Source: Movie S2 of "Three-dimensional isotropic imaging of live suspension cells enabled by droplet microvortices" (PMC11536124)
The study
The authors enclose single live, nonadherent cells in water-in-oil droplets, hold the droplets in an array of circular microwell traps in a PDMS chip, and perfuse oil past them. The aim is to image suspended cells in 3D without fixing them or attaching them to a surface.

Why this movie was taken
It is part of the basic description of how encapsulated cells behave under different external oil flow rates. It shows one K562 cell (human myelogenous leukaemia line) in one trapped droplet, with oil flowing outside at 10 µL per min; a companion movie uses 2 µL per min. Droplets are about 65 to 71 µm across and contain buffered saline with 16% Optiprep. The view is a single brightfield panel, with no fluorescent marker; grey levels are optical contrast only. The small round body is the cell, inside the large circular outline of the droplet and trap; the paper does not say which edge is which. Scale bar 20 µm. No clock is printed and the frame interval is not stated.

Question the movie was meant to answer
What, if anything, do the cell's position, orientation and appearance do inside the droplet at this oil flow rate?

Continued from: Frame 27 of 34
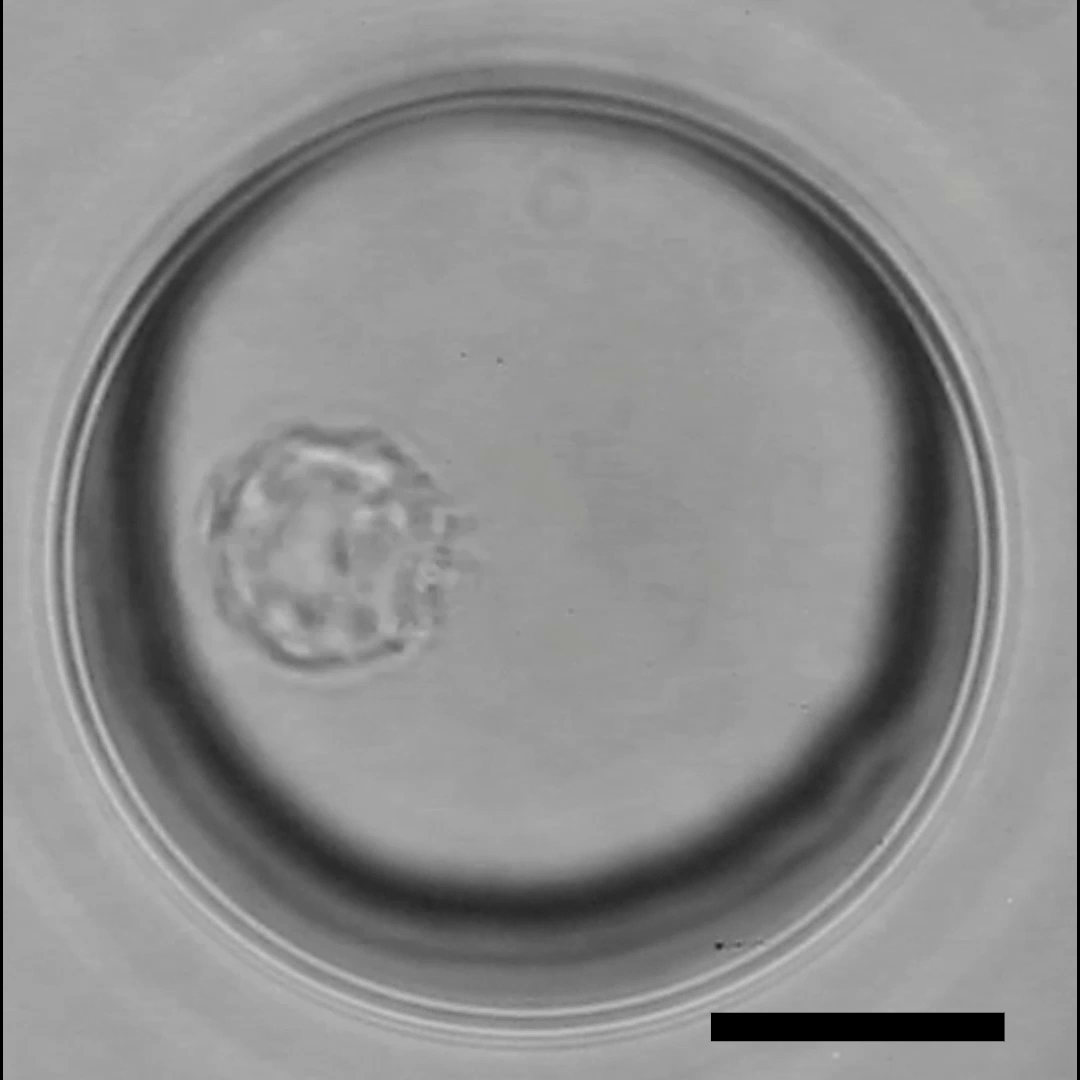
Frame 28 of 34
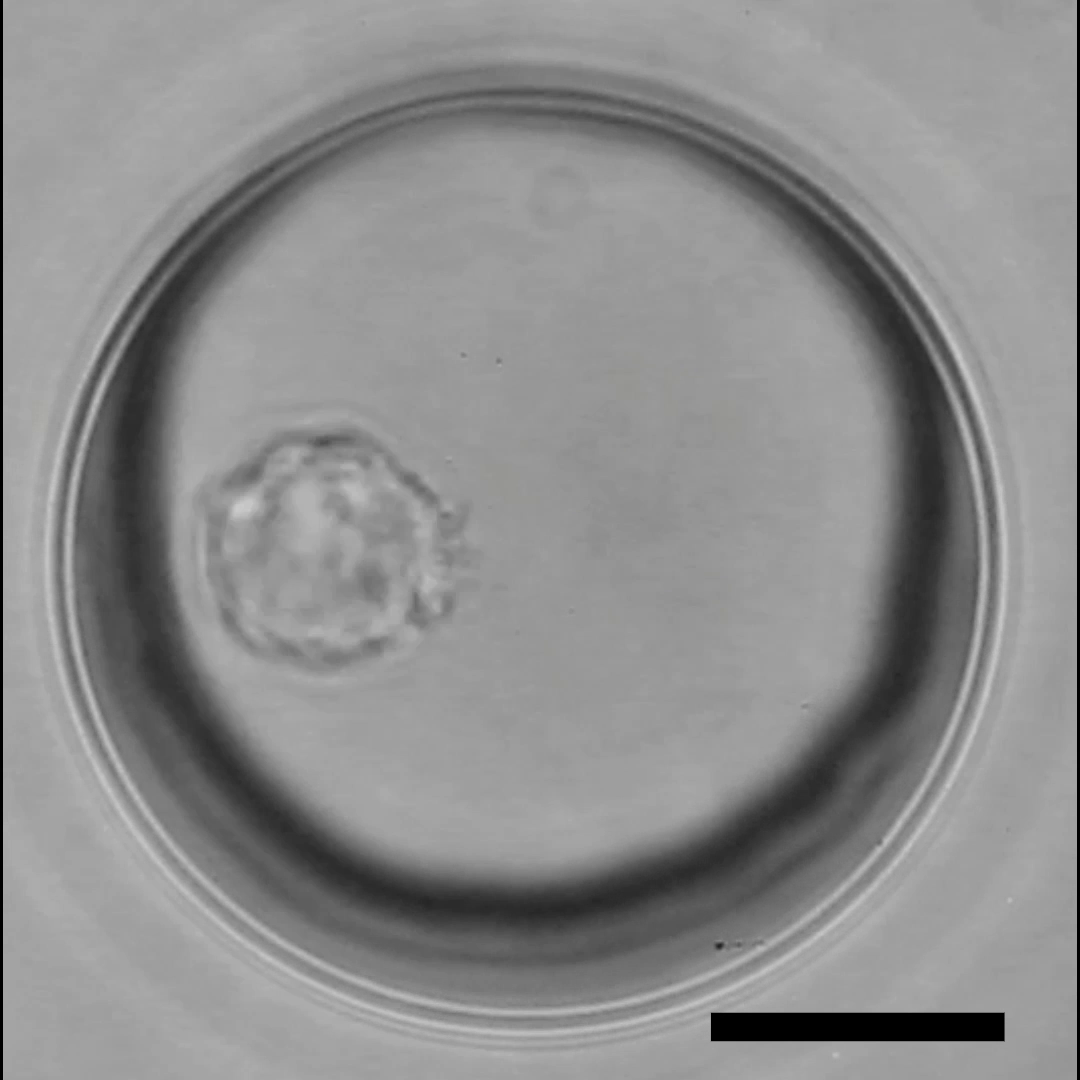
The cell has probably rolled about one more step, bringing its most angular profile back into focus. Its outline is now faceted, with a small corner toward the droplet edge, much like frame 16, which is again twelve frames earlier. The long bright streak under one flank has broken into patches, and the dark streak in mid-cell is gone. A whole section has therefore been replaced at once, which suits turning better than local cortical contraction.

The cap still faces the droplet centre. Its hair-like projections now fill a shorter fringe between two dark knobs, the larger being a granule cluster on one side, as at frames 15 and 16. These are probably microvilli, folds or small blebs carried by the turning surface. The bright spot beside the corner has brightened at the place where its slide along the margin began in both earlier rounds, as expected of a structure carried back into focus by the turn. If the cycle holds, softer lobes and then a cleaner, rounder section should follow, while the spot moves off along the margin. The cell remains in place at about 16–17 µm.

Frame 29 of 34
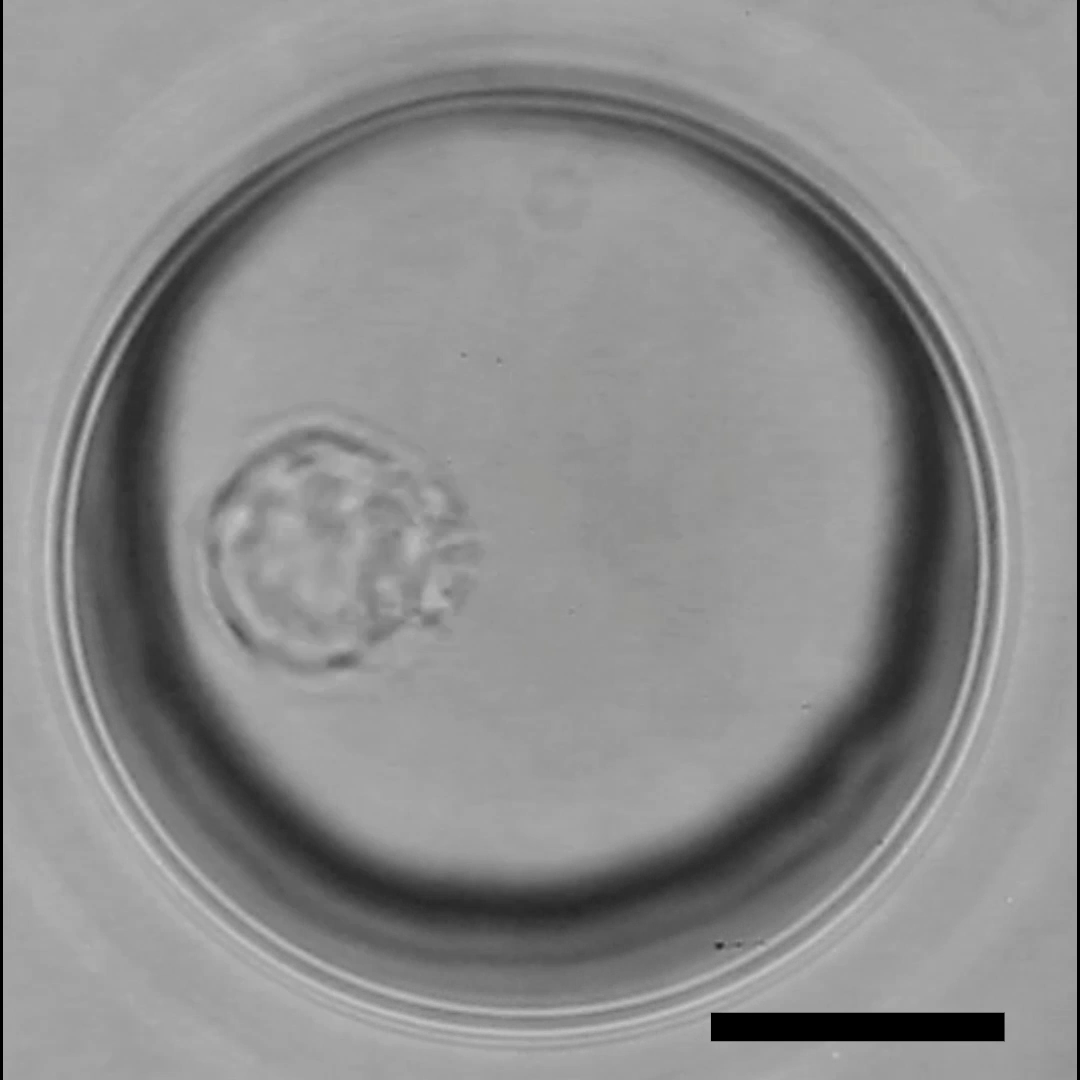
The cell has probably rolled one step further, bringing the broad, lobed part of its cap into focus as the repeating-turn idea predicted. Its faceted margin and small corner have given way to a smooth, rounded arc, while the short fringe at the pole is now a fan of soft lobes separated by fine radial streaks and reaching about 2–3 µm beyond the body. This closely matches the lobed view of frame 17, again twelve frames earlier.

The lobes look broader than the earlier hair-like projections, so they are more likely folds, ruffles or small blebs than microvilli alone. The same folds could look hair-like edge-on, though brief protrusion by the cortex is also possible. The granule knob beside the pole is smaller but stays in place. The bright spot opposite is dimmer and has begun to slide along the margin, as in the earlier rounds. The body remains about 16–17 µm wide, with no net transport.

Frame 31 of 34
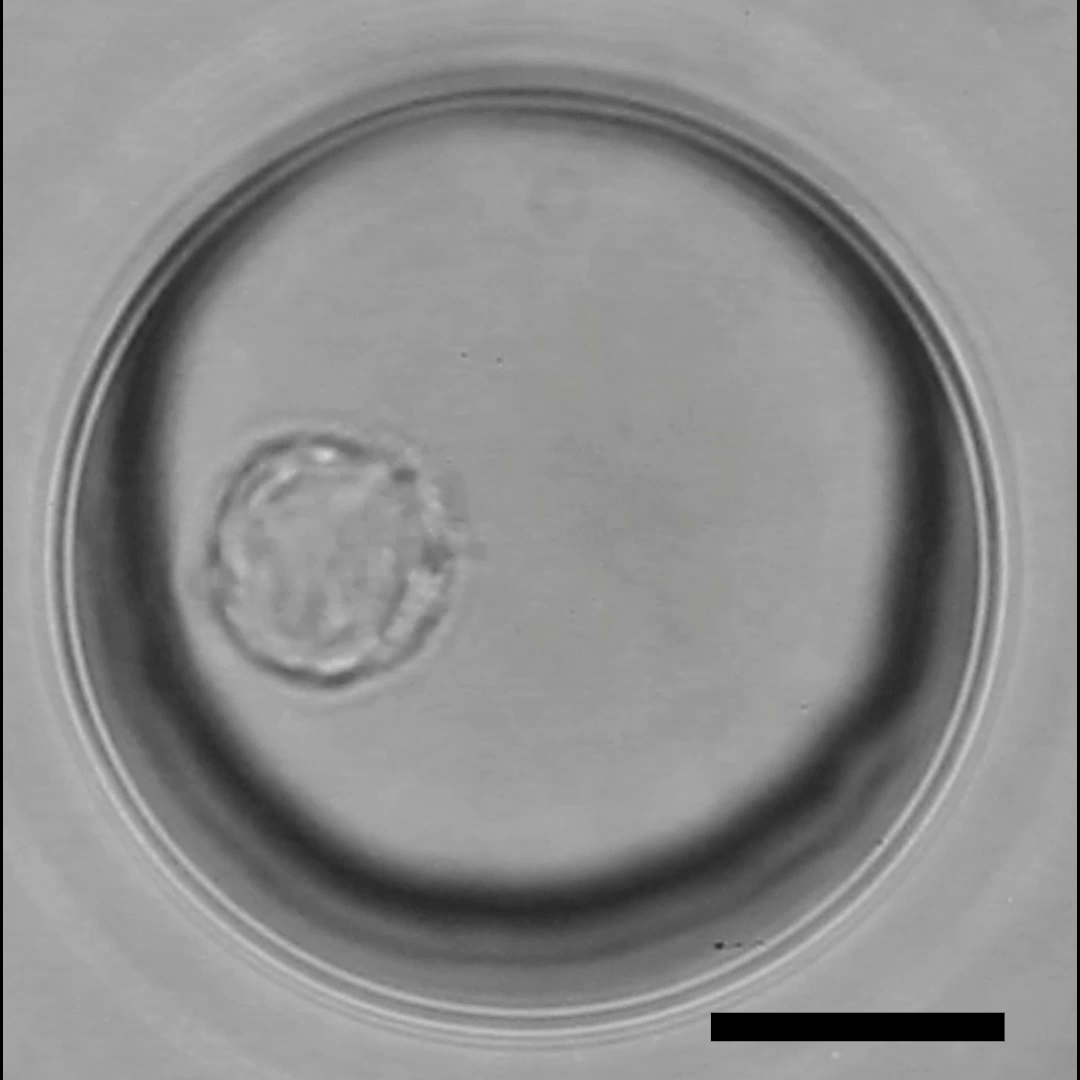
The cell has probably rolled two more steps, bringing its clean, round section back as predicted. One frame after the last note, a dark granular cluster sat in a recess beside the pole, as at frame 18. It is now gone, and a nearly continuous margin encloses a smoother interior. A compact dark spot and a narrow projection, about 2 µm long, mark the pole as at frame 19. Both views return after twelve frames.

Where the cluster sat, a thin granular pocket now lies between the outer margin and a curved inner boundary. It could be cytoplasm beside an eccentric nucleus, or a fold or bleb cut through another plane. Cortical retraction could fill the recess once, but repeating both views in order favours a nearly rigid turn. The body remains about 16–17 µm wide, and its centre shifts by less than 1 µm, more like wobble than transport.

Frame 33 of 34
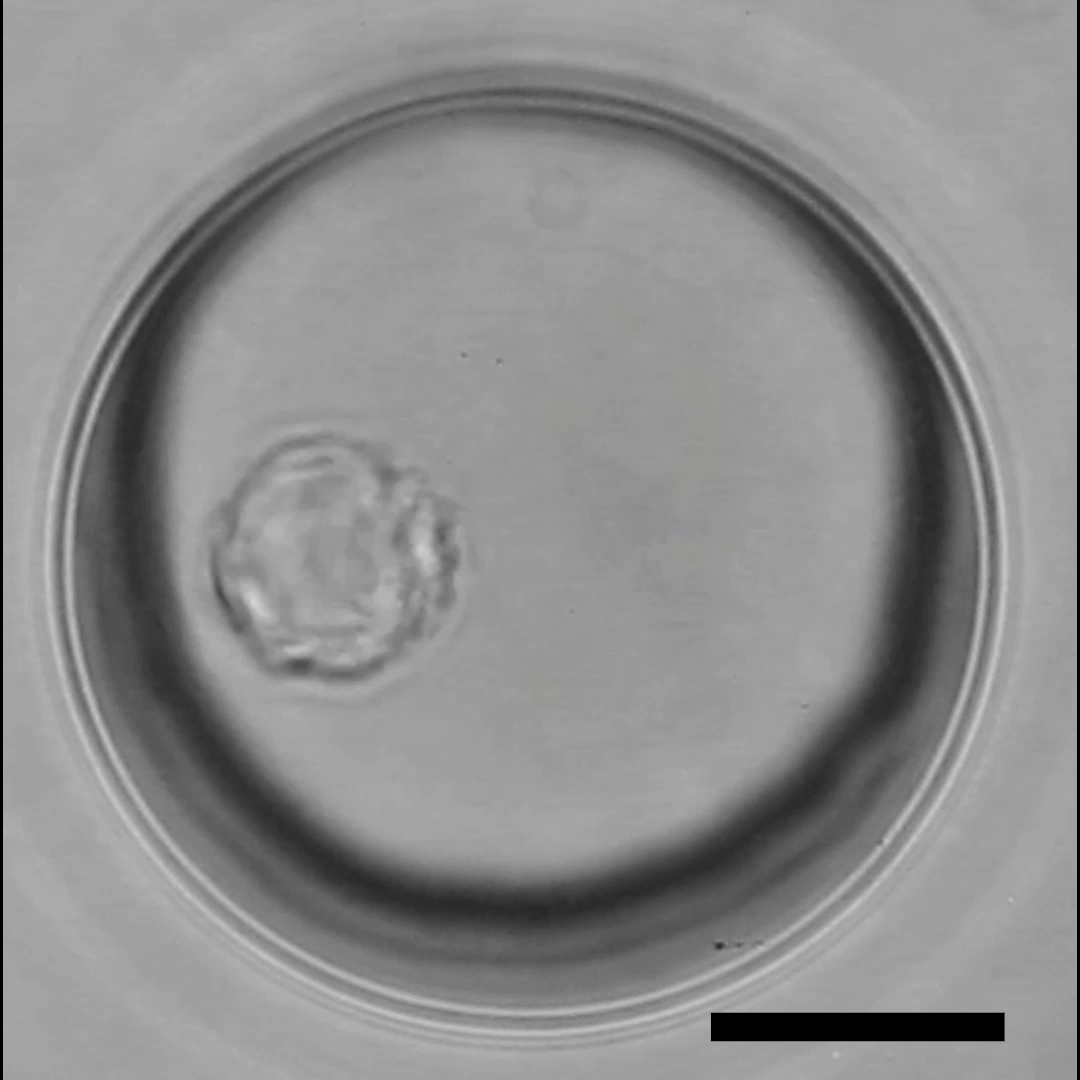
The cell has probably rolled two more steps, turning its separate-looking cap back into profile. It first passed through a nearly round section with bright patches beneath the margin and a dark granule at the pole. Now a cleft on one flank sets the main body apart from the cap, where a bright band lies under an edge of dark granules. The bright spot opposite the cap has brightened again after its third slide along the margin facing the droplet edge, about 6 µm since frame 28. These views match frames 20 and 21, again twelve frames earlier.

Three showings of the notched cap at twelve-frame spacing, at frames 9, 21 and now, make repeated cortical pinching unlikely, though unseen extra turns remain possible. The cell stays about 16–17 µm wide and in place, perhaps in a slow part of the recirculation or resting near the droplet floor, where shear can turn it without carrying it along. In simulations of another droplet device, a cell placed at the stagnation point of the vortex likewise spins without travelling (PMC8304737).

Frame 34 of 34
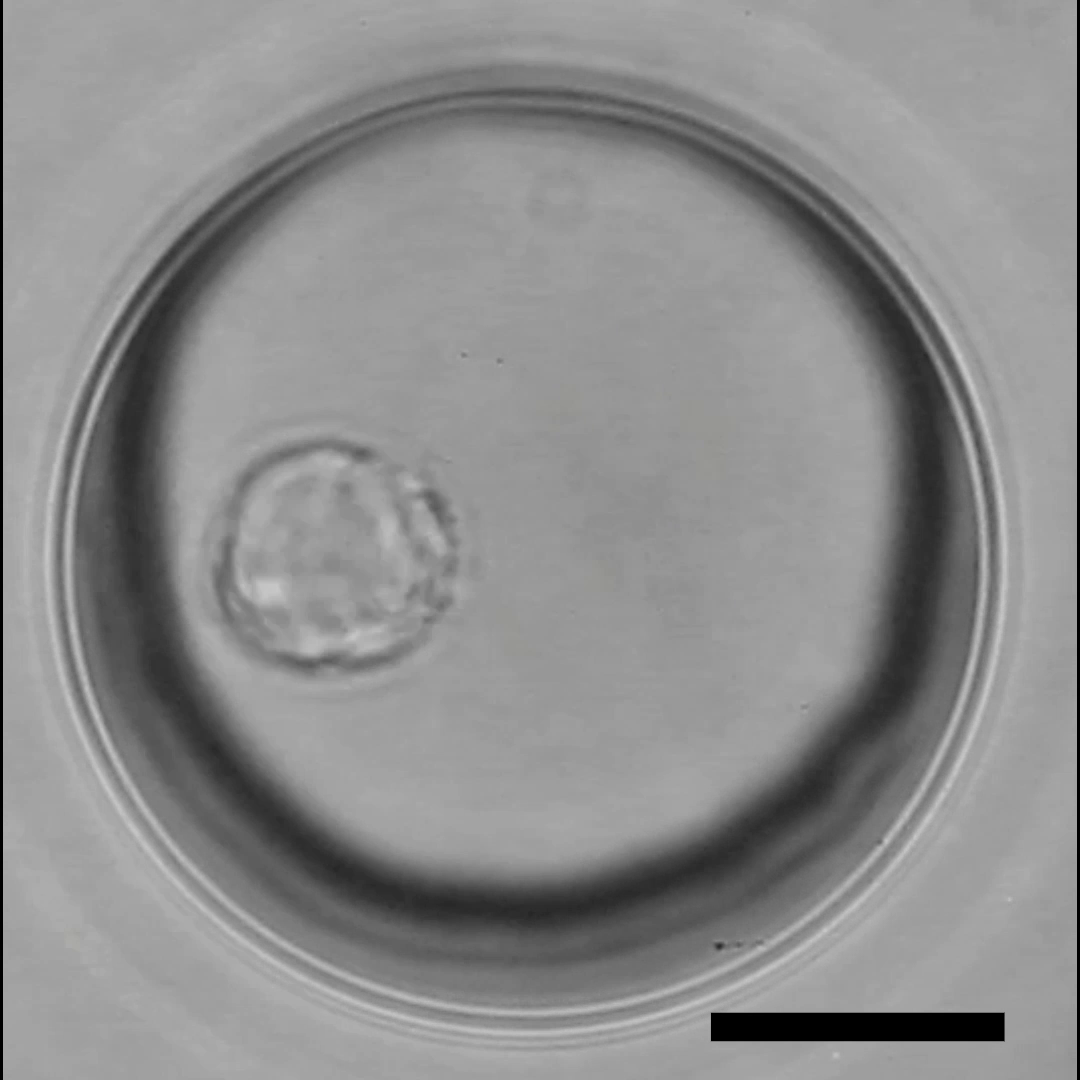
The cell has probably rolled one more step, turning the cleft beside its cap partly out of profile. The cleft is now a shallow notch on an otherwise rounder margin, a dark streak edges the cap over a narrower bright band, and the bright spot opposite sits about 1 µm farther inward. This closely matches frame 22, so the twelve-frame repeat holds to the end.

Across the movie the cell has therefore made roughly two and three-quarter cycles, if one repeat is one turn, with no net transport or lasting change in size or polarity. Its axis lies near the image plane, so the torque probably comes from saline moving at different speeds above and below it, as in a vertical recirculation driven by the oil; the flow direction is not given to test this. The cap and folds last through whole cycles, so the cell behaves mainly as a passive, nearly rigid body, although slight cortical reshaping cannot be excluded.

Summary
A K562 cell floats in a saline droplet with nothing to grip. It probably rolls almost in place, like a nearly rigid body, about an axis lying near the image plane. Viscous drag from recirculating saline, driven through the droplet interface by outside oil, is the likely source of torque; cortical tension keeps the body round.

A granular pole faces the droplet centre throughout, while sections between the poles change in every frame. The ragged pole appears around frames 1, 13 and 25. The scalloped surface with fine projections returns around frames 3–4, 15–16 and 27–28, a clean round section at 7, 19 and 31, and a cleft beside the cap around 9–10, 21–22 and 33–34. A bright spot opposite the cap slides about 6 µm along the margin in each cycle, always the same way, then moves inward and fades. One cycle takes just under twelve frames, so the movie holds about 2.8 cycles, if each is one turn. Real time is unknown. The cell keeps its diameter of about 16–17 µm, its polarity and its off-centre place.

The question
The movie answers this mostly. Position is clear: the cell stays near one side of the droplet from frame 1 to 34, with wobble of about 1–1.5 µm. Orientation is fairly clear: it turns steadily out of plane, and every frame from 13 on best matches the one twelve frames earlier. Appearance changes repeatedly, but the same views return in order, so most change probably comes from turning rather than remodelling. Matches weaken after two cycles. A cycle slightly shorter than twelve frames explains at least part of that; slow reshaping or drift of the axis may add to it.

In the companion movie at 2 µL per min, a K562 cell also turns in place with its rough pole facing the droplet centre, but takes about 39 frames per cycle. If both movies share a frame interval, five times the oil flow goes with about 3.3 times faster turning, which would support flow as the cause. The movie cannot give absolute speed, tell which way the upper face rolls, exclude extra whole turns between frames, or prove that oil drives the motion. That needs the frame interval and a no-flow control.

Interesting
1. The cell keeps one rough pole through whole cycles. This could be a stable cap of microvilli, folds or small blebs beside an eccentric nucleus. I am fairly sure it persists, but unsure what it is. Live membrane, actin and nuclear labels would identify it; mild actin or myosin inhibition would test what maintains it.

2. The rolling axis runs close to this pole but probably not through it, since the spot opposite swings by roughly 3 µm to either side. Uneven mass or shape could align the cell in flow, or the match could be chance. The slower movie shows the same arrangement, but may show the same cell, so my confidence is low. Measuring the angle between cap and axis in many cells, and varying Optiprep density, would test it.

3. The cell turns without being carried along. It may sit near a slow centre of recirculation, where simulated cells in another droplet device spin without travelling (PMC8304737), or rest on the droplet floor. Absence of transport is clear in the image plane; the reason is a guess. Tracer beads, cell height from 3D imaging, and stopping or reversing the oil would separate these.

